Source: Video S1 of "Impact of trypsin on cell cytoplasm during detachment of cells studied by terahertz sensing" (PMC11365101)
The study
The authors use terahertz sensing, confocal microscopy and a propidium iodide (PI) test on MDCK1 cells, an epithelial dog kidney line grown as a monolayer, to ask how trypsin affects cell shape and cytoplasmic content. Trypsin is a protease routinely used to harvest adherent cells; the EDTA mixed with it chelates calcium and magnesium.

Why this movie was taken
It monitors cell morphology and plasma membrane integrity over time. Cells grown for 48 h in 96-well plates to about 95% confluency were washed in PBS without calcium or magnesium and imaged in an IncuCyte S3. Left panel: control (taken to be no trypsin). Right panel: trypsin/EDTA, 8 µM, with 1 µM PI. Grey is phase contrast; red/orange is PI, a DNA-binding dye that enters only cells whose plasma membrane has lost integrity. Images were taken about every 5 min; the printed clock runs from 0 to 2 h 4 min. The scale bar label is hard to read (possibly 400 µm).

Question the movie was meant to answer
Do cell morphology and PI entry change over about 2 h in trypsin/EDTA compared with control, and if so, when and in how many cells?

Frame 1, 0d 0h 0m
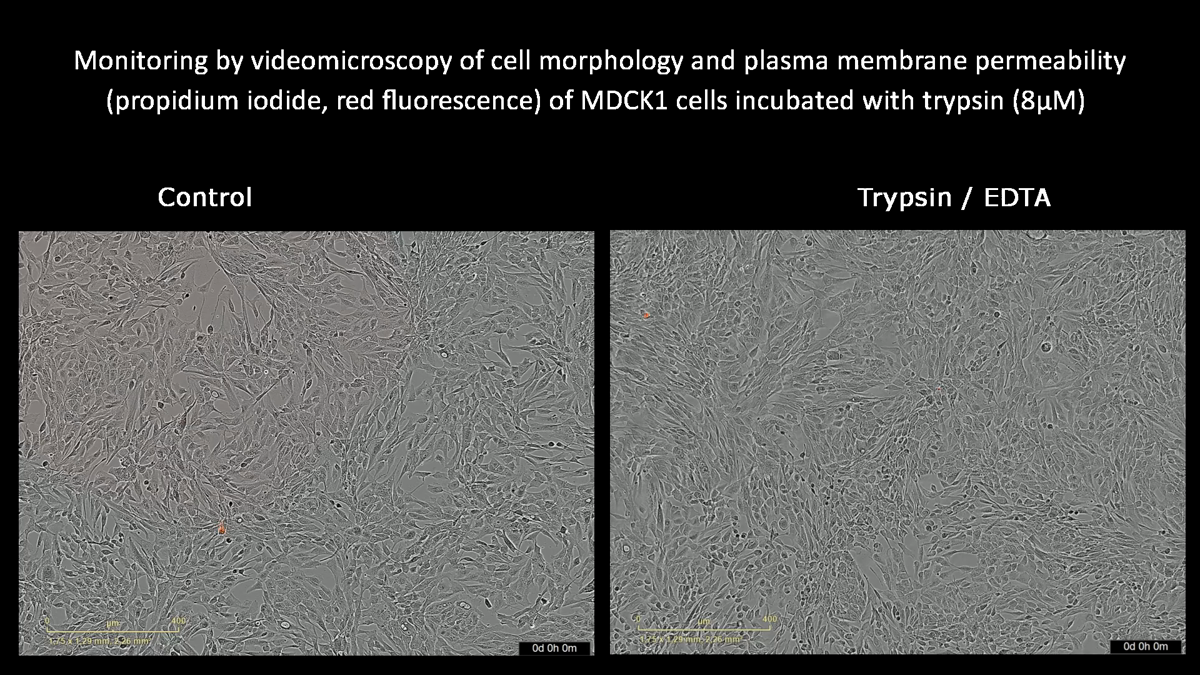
The MDCK1 cells are still spread flat and anchored in both wells, so neither the proteolysis nor the calcium loss has visibly loosened them yet. In adherent epithelial cells generally, integrins grip matrix on the plastic and calcium-dependent cadherins join neighbours, and these attachments hold the contractile actomyosin cortex under tension. Trypsin cuts exposed proteins after lysine or arginine, while EDTA withdraws the calcium and magnesium that cadherins and integrins need. The experiment asks whether losing this anchorage only lets cells retract and round up, or also breaches the plasma membrane and lets PI reach nucleic acid.

Many cells are elongated and aligned in streams, with more compact polygonal cells packed among them, rather than forming a uniform cobblestone sheet. MDCK cultures are known to mix spindle-like and epithelial-like cells, and flat, elongated clones have been isolated from them (PMC3772841), so this is probably the strain's own character. Cell-free gaps remain in both wells and look larger in the control, so the treated layer starts somewhat denser. Only about one control cell and two treated cells carry PI, probably isolated deaths from culture or washing, so nearly all membranes exclude the dye at the start. The diffuse PI-channel haze over part of the control is uneven background, not dye entry. The few compact, rounded cells already present could be dividing or dying, and must not be credited to trypsin.

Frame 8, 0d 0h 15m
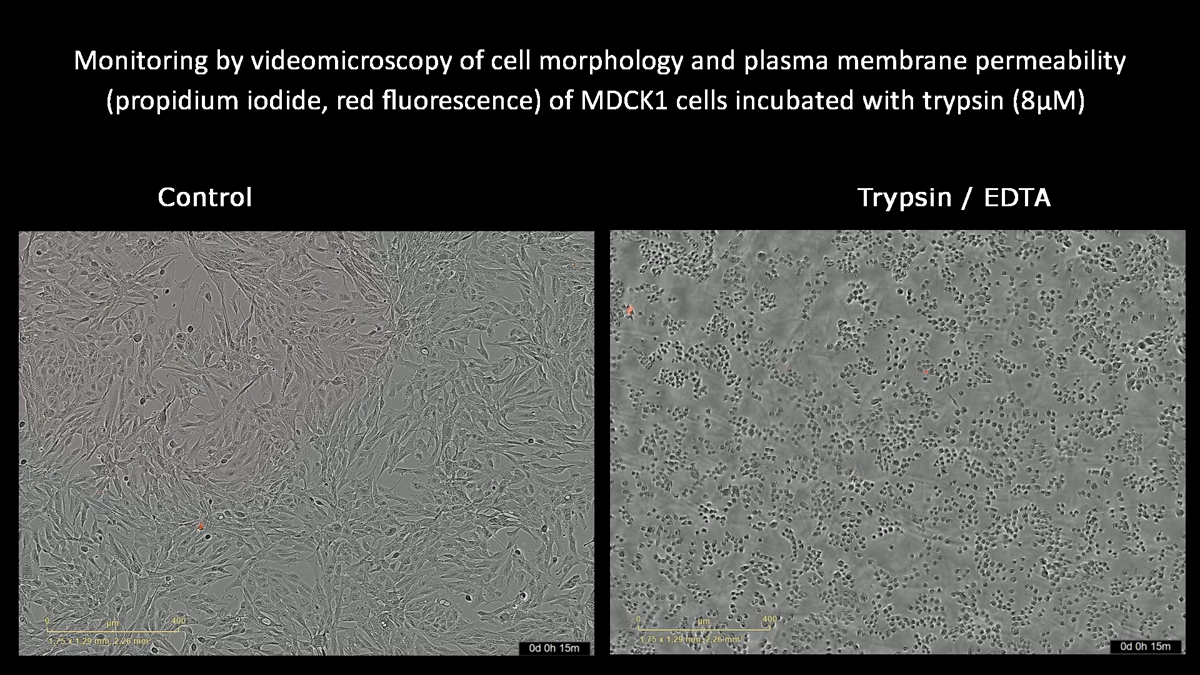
Within 15 minutes the treated cells have lost their anchorage and almost all have rounded up, leaving compact bodies and bare substrate where the streams of spread cells lay; only an occasional elongated cell remains. Once adhesions give way, the tensed actomyosin cortex probably pulls each cell in toward a sphere. The movie cannot separate trypsin's cutting of adhesion proteins from EDTA's removal of calcium and magnesium, which probably act together. Many cells sit in loose clusters, perhaps held by residual junctions or simply gathered by retraction and drift, and some may already float.

The control cells stay spread and aligned, so imaging and the wash alone do not explain the collapse. PI clearly marks two treated cells, as at the start, with two more signals so faint and out of focus that they are easily missed, and one or two control cells. This drastic shape change therefore happens without widespread membrane breach: rounding here is detachment, not death, although PI would miss smaller leaks or early injury.

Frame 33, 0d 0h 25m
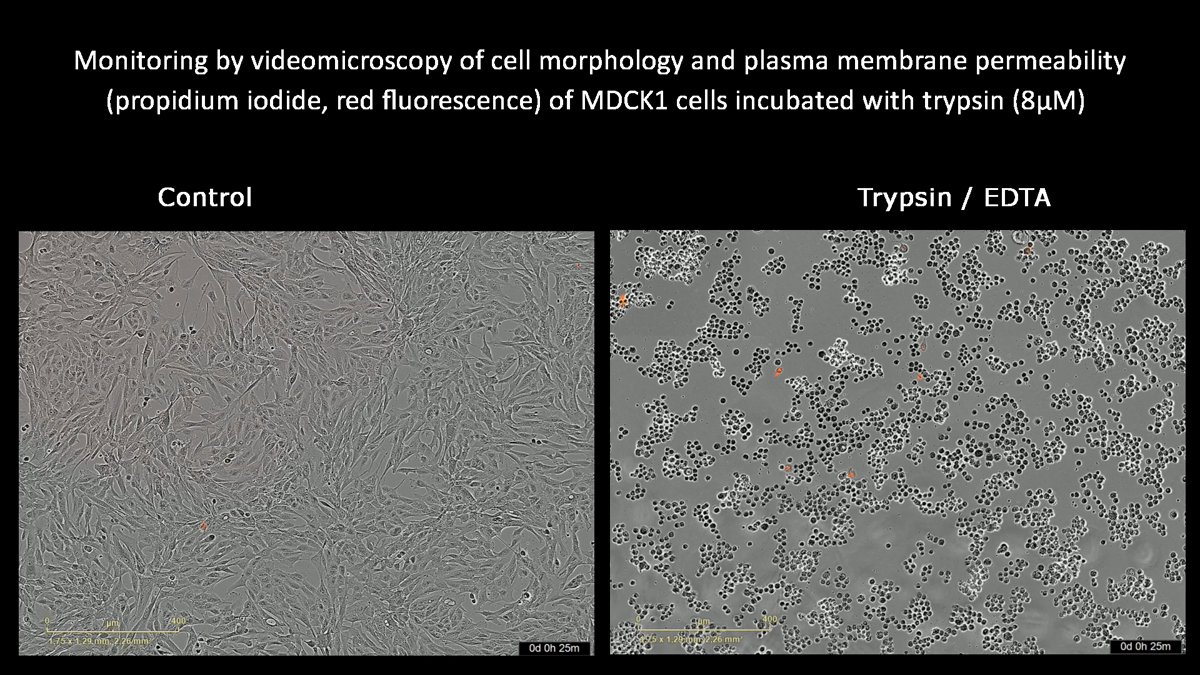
The treated cells have finished detaching: over the last five minutes the angular bodies have given way to smooth spheres, and they now lie in clusters and chains with clear substrate between them. With adhesion gone, cortical tension and internal pressure probably set the shape, although sharper focus exaggerates how abruptly it changed. The cells have also shifted relative to one another, so many are probably loose and carried together by fluid motion. Some patches are bright and crowded, as if cells were piled above the focal plane. Residual contacts or sticky debris could hold these aggregates together; the frames do not show which.

PI now marks about eight of the two to three thousand treated cells in view. Part of this rise is only apparent, because two of the eight were already faintly stained but out of focus at 15 to 20 minutes, and two others lie at the field's edge. Most membranes still exclude the dye.

Control cells remain spread, with two PI-positive, and are still cycling: one that was round at 15 minutes had split into two round daughters by 20. Some rounding in the control is therefore mitosis, which the adherent layer accommodates without coming loose.

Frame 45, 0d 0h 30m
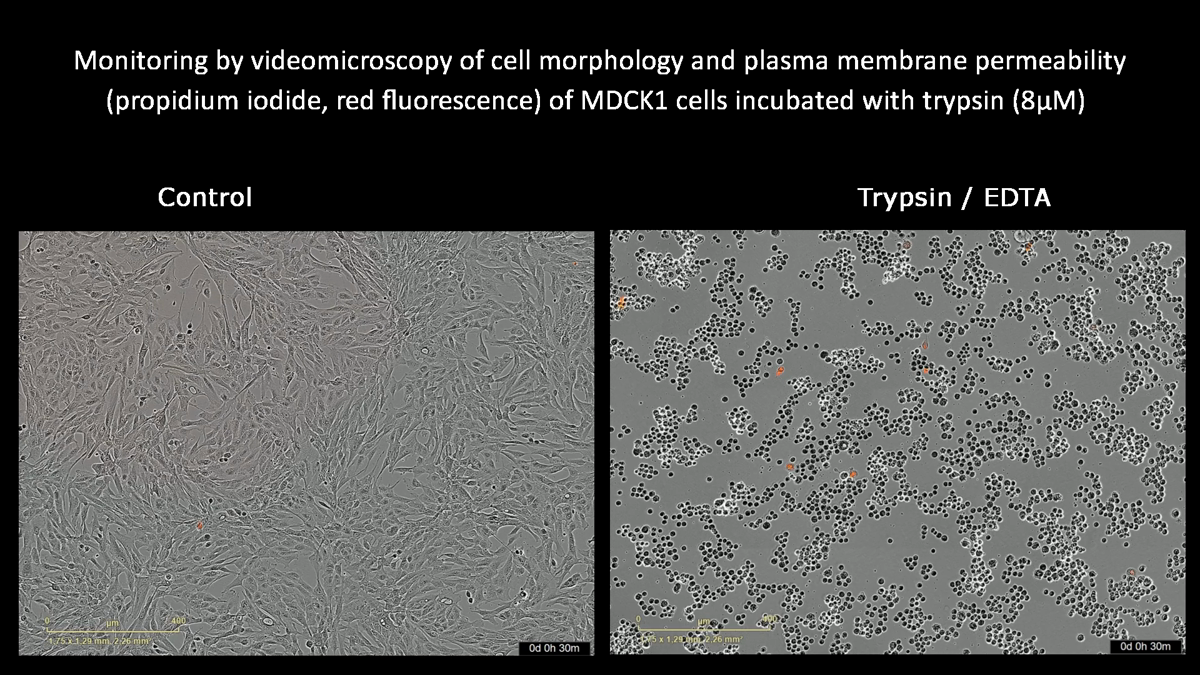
The treated cells have nothing left to retract: they remain smooth spheres, and what changes now is their position. Unstained clusters shift and rearrange by different amounts, as expected of detached cells carried by fluid rather than crawling; only roughly a fifth of the cells keep their place to within about 5 µm over these five minutes. Blurred shadows low in the treated field have gone and some piled patches look flatter, so suspended clumps have probably settled or drifted away.

Several PI-positive cells belong to the minority that barely moves while neighbouring clusters slide past, and some keep an irregular or tailed outline. They are probably still stuck to the plastic, perhaps having lost the energy supply and active cortex needed to pull into a sphere. That would fit cells already damaged before or early in detachment, though the frames cannot date the injury, and some unstained spheres stay put as well.

PI marks about nine or ten treated cells; the one or two faint additions are too little to call a rise. Most rounded cells still exclude the dye after 30 minutes, and the control cells remain spread, with two PI-positive.

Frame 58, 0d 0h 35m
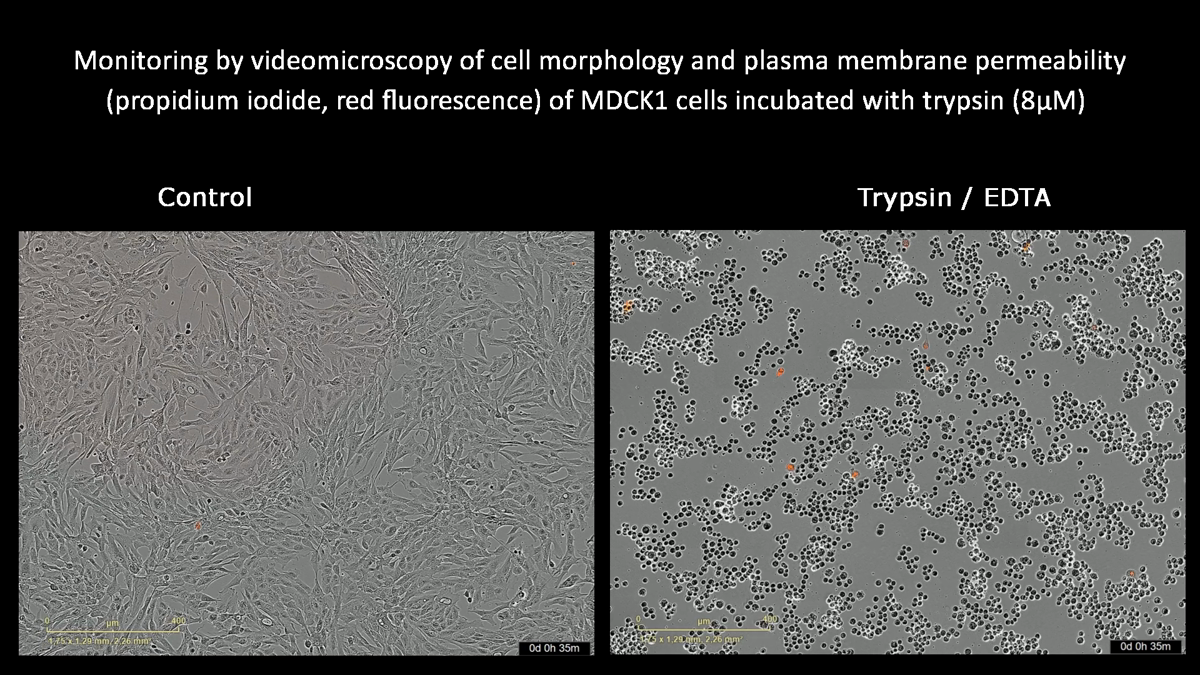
The detached cells remain intact spheres, and loose groups keep rearranging without dispersing into single cells. One flat patch has gathered into a brighter, piled clump, while another piled patch has loosened. Shifts that differ between neighbouring groups still suggest passive drift and settling. Groups that move while staying together suggest some cohesion, perhaps residual junctions or sticky debris, although settled cells might also simply lie side by side.

The same roughly eight or nine treated cells carry PI, with no convincing new entry. One in a cluster looks weaker, more likely through focus or overlap than membrane repair. Several isolated PI-positive cells, including the tailed one, have again stayed put, supporting residual attachment. However, the stained material in the clump at the field's edge moved with its neighbours, so membrane damage does not always mean being stuck.

Five more minutes of exposure therefore add no detectable membrane failure. Control cells stay spread, with about two PI-positive.

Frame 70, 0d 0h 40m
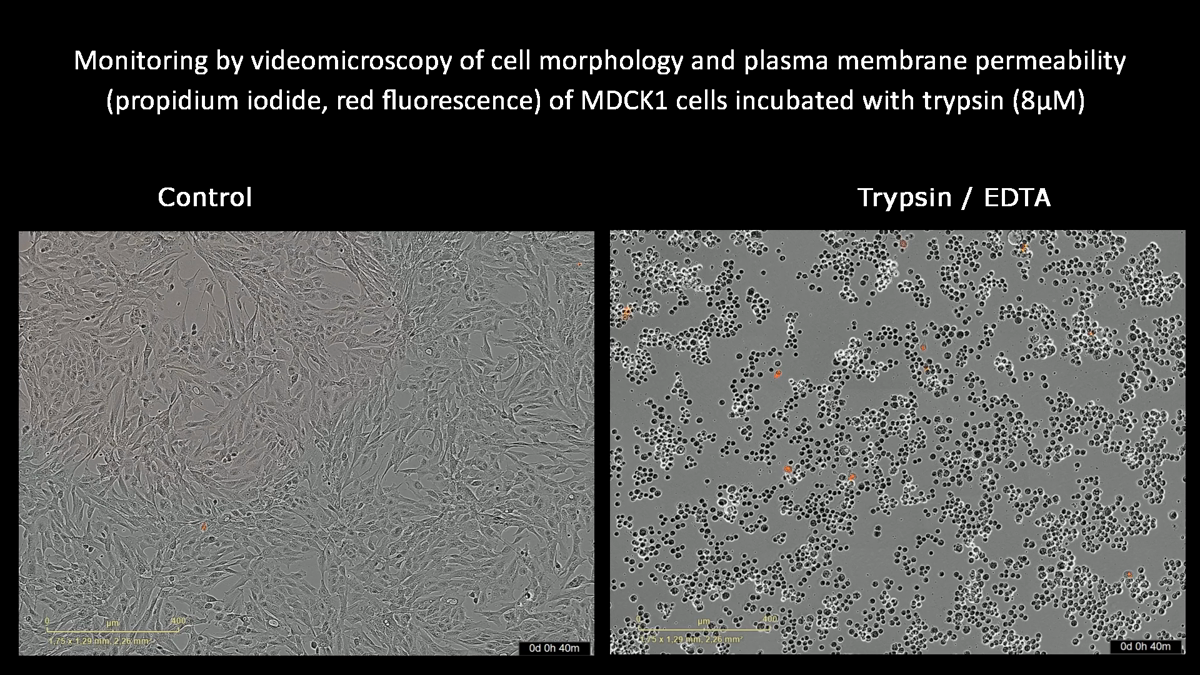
The treated cells remain detached and their membranes keep excluding PI, so another five minutes of exposure changes how they are grouped, not their integrity. The clusters shift by different amounts: one near the upper edge tightens into a brighter heap, while a flat, ordered patch becomes more jumbled and piled. Gentle fluid motion and settling probably drive this, and the lack of broad dispersal fits weak cohesion without proving it.

The isolated PI-positive cells, including the tailed one, share nearly the same small displacement, as expected if the field itself shifted slightly while they stayed fixed to the plastic. Some 30 percent of the cells, almost all unstained, hold their places in the same way, including a round one beside a stained cell. Staying put is therefore not unique to leaky cells: intact spheres can also rest in place, through residual attachment or simply because they have settled. The stained clump at the edge again travels farther, with its neighbours.

About ten treated cells carry PI, one very faint, with no convincing new entry. Control cells stay spread, with about two PI-positive; the two daughters of the earlier division have flattened back onto the plastic, so adhesion there is still being rebuilt normally.

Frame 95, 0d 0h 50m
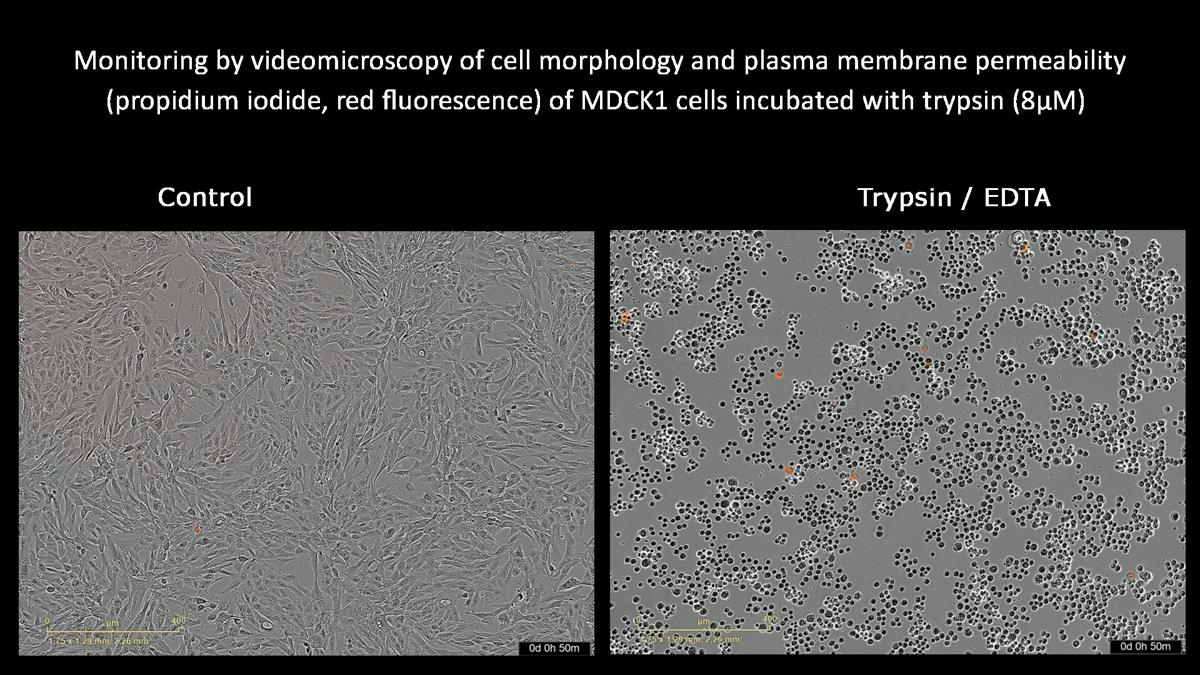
The detached cells are settling, while nearly all keep their membranes closed to PI. About half of them now hold their places to within about 5 µm over five minutes, up from a quarter to a third earlier. Some bright heaps, notably one near the centre, have opened into flatter groups where single spheres can be told apart, but the heap near the upper edge has only changed outline and is still piled. Piled cells probably slide down onto the substrate as weak contacts yield; continued proteolysis could help, but gravity and gentle fluid motion may suffice. Chains and small clusters persist, so dispersal is incomplete.

The isolated PI-positive cells, including the tailed one, keep their relative positions, and so does the unstained sphere beside one of them. Residual attachment remains possible for both, though settling now gives many intact cells the same stillness. About ten treated cells carry PI. One very faint signal within a central cluster appears by 45 minutes and remains at 50, possibly a new entry or a stained cell drifting into view, but no wave of permeabilization follows. Control cells stay spread, with two PI-positive.

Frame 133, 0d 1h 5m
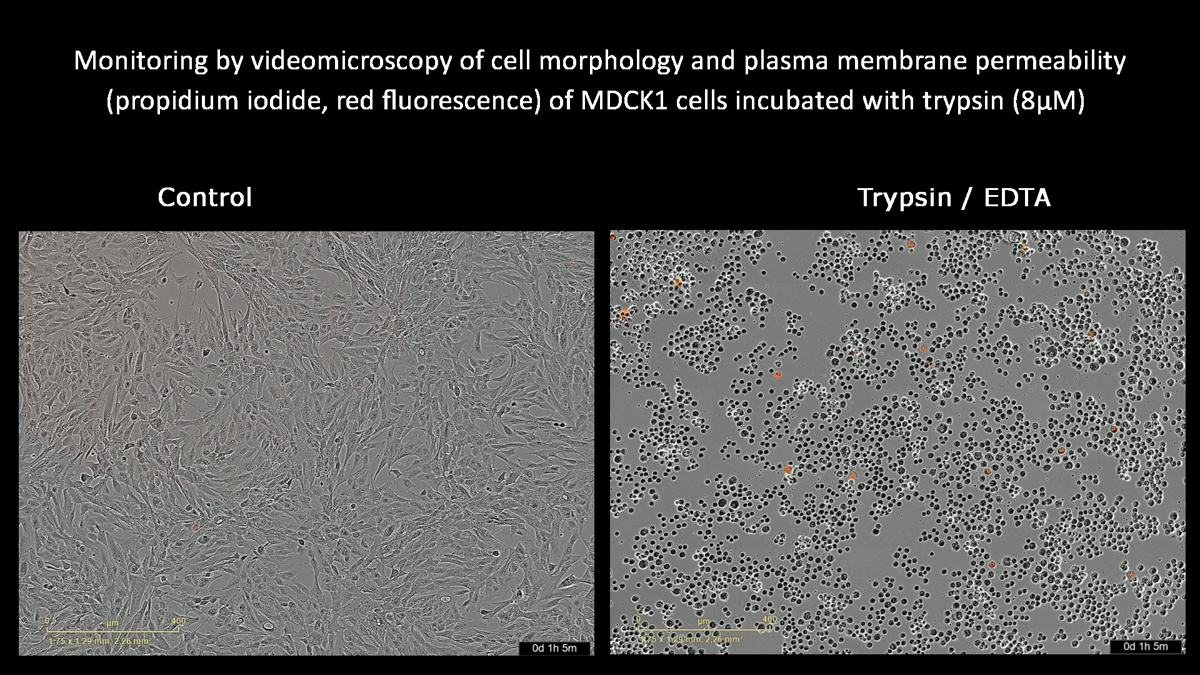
A small number of detached cells now appear to be losing membrane integrity, one by one: PI marks about 17 treated cells, up from about ten at 50 minutes. The additions come in steps: three scattered cells are stained by 55 minutes, two more by 60 and two by 65, the last including only a trace in a central heap. Two of the first three hardly move, which favours dye entering cells already in view, while the third travels with its heap. By now about two thirds of the cells keep their places from one image to the next, so drift explains less than it did.

Several newly stained cells are round, unlike the tailed cell stained earlier, so they probably failed after rounding. Prolonged protease exposure, lost calcium and magnesium, or lost anchorage could each contribute. Anoikis, death from lost anchorage, is probably too slow to dominate; in one MDCK study it was assayed after 24 hours on a non-adhesive surface (PMC5658677).

Nearly all the spheres still exclude PI and keep their shape while some clusters shift and loosen. Control cells stay spread, with two PI-positive, so the increase is confined to the treated well. One control cell rounds up and has split into two by 60 minutes, so that layer is not only adherent but still proliferating.

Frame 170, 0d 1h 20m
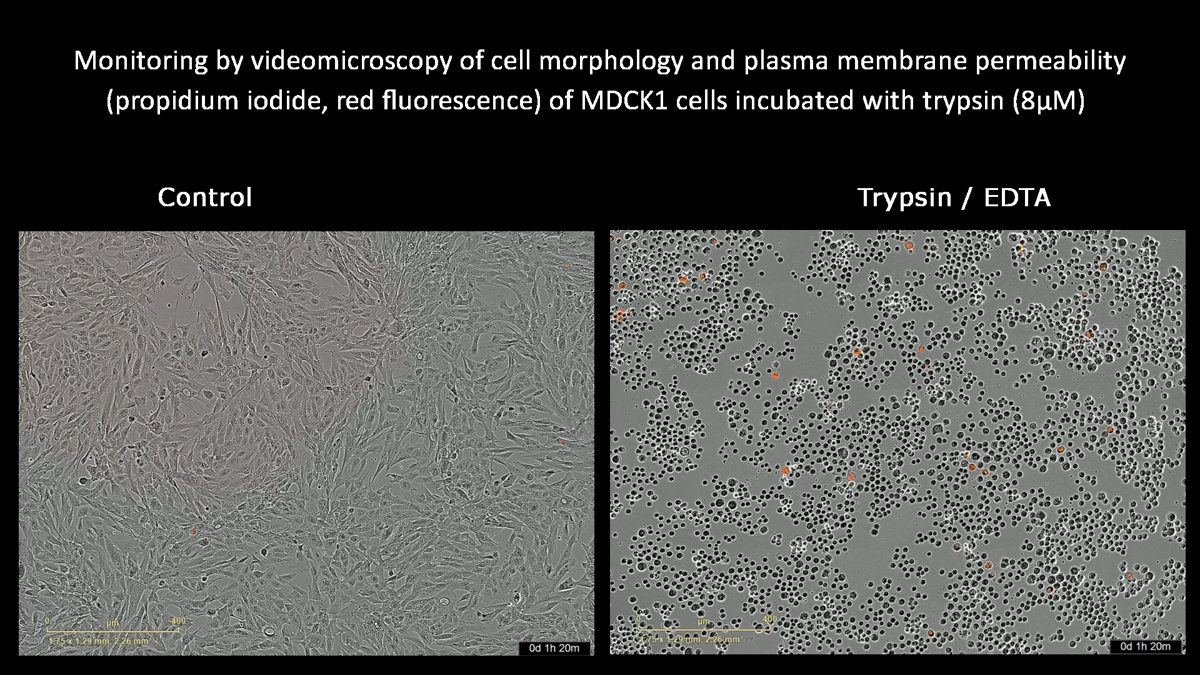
Membrane failure is continuing cell by cell among the detached cells: PI now marks about 24, up from 17, still under one percent of the population. One cell in a central heap goes from a trace to strong staining between 65 and 70 minutes and stays bright, as expected when PI binds nucleic acid after entering through a breached membrane. About three scattered cells are added by 70 minutes. By 75 minutes two more cells in the upper group, one in a small central group and one lower down have stained, and only a trace is added by 80 minutes. Most clusters now hold their arrangement, so drift explains few of these additions.

Some unstained spheres are larger, paler and mottled. They are probably not swelling: similar large cells were present as soon as the layer rounded up, and the typical sphere has kept the same diameter since 25 minutes. They may instead be large or multinucleate cells, since giant multinucleated cells arise in elongated, flat MDCK clones (PMC3772841).

Control cells stay spread. A third PI signal appears there near the edge by 70 minutes, beside the newly divided pair, then slips some 30 µm between neighbours in ten minutes, so it may be a loose dead cell rather than a spread one failing in place.

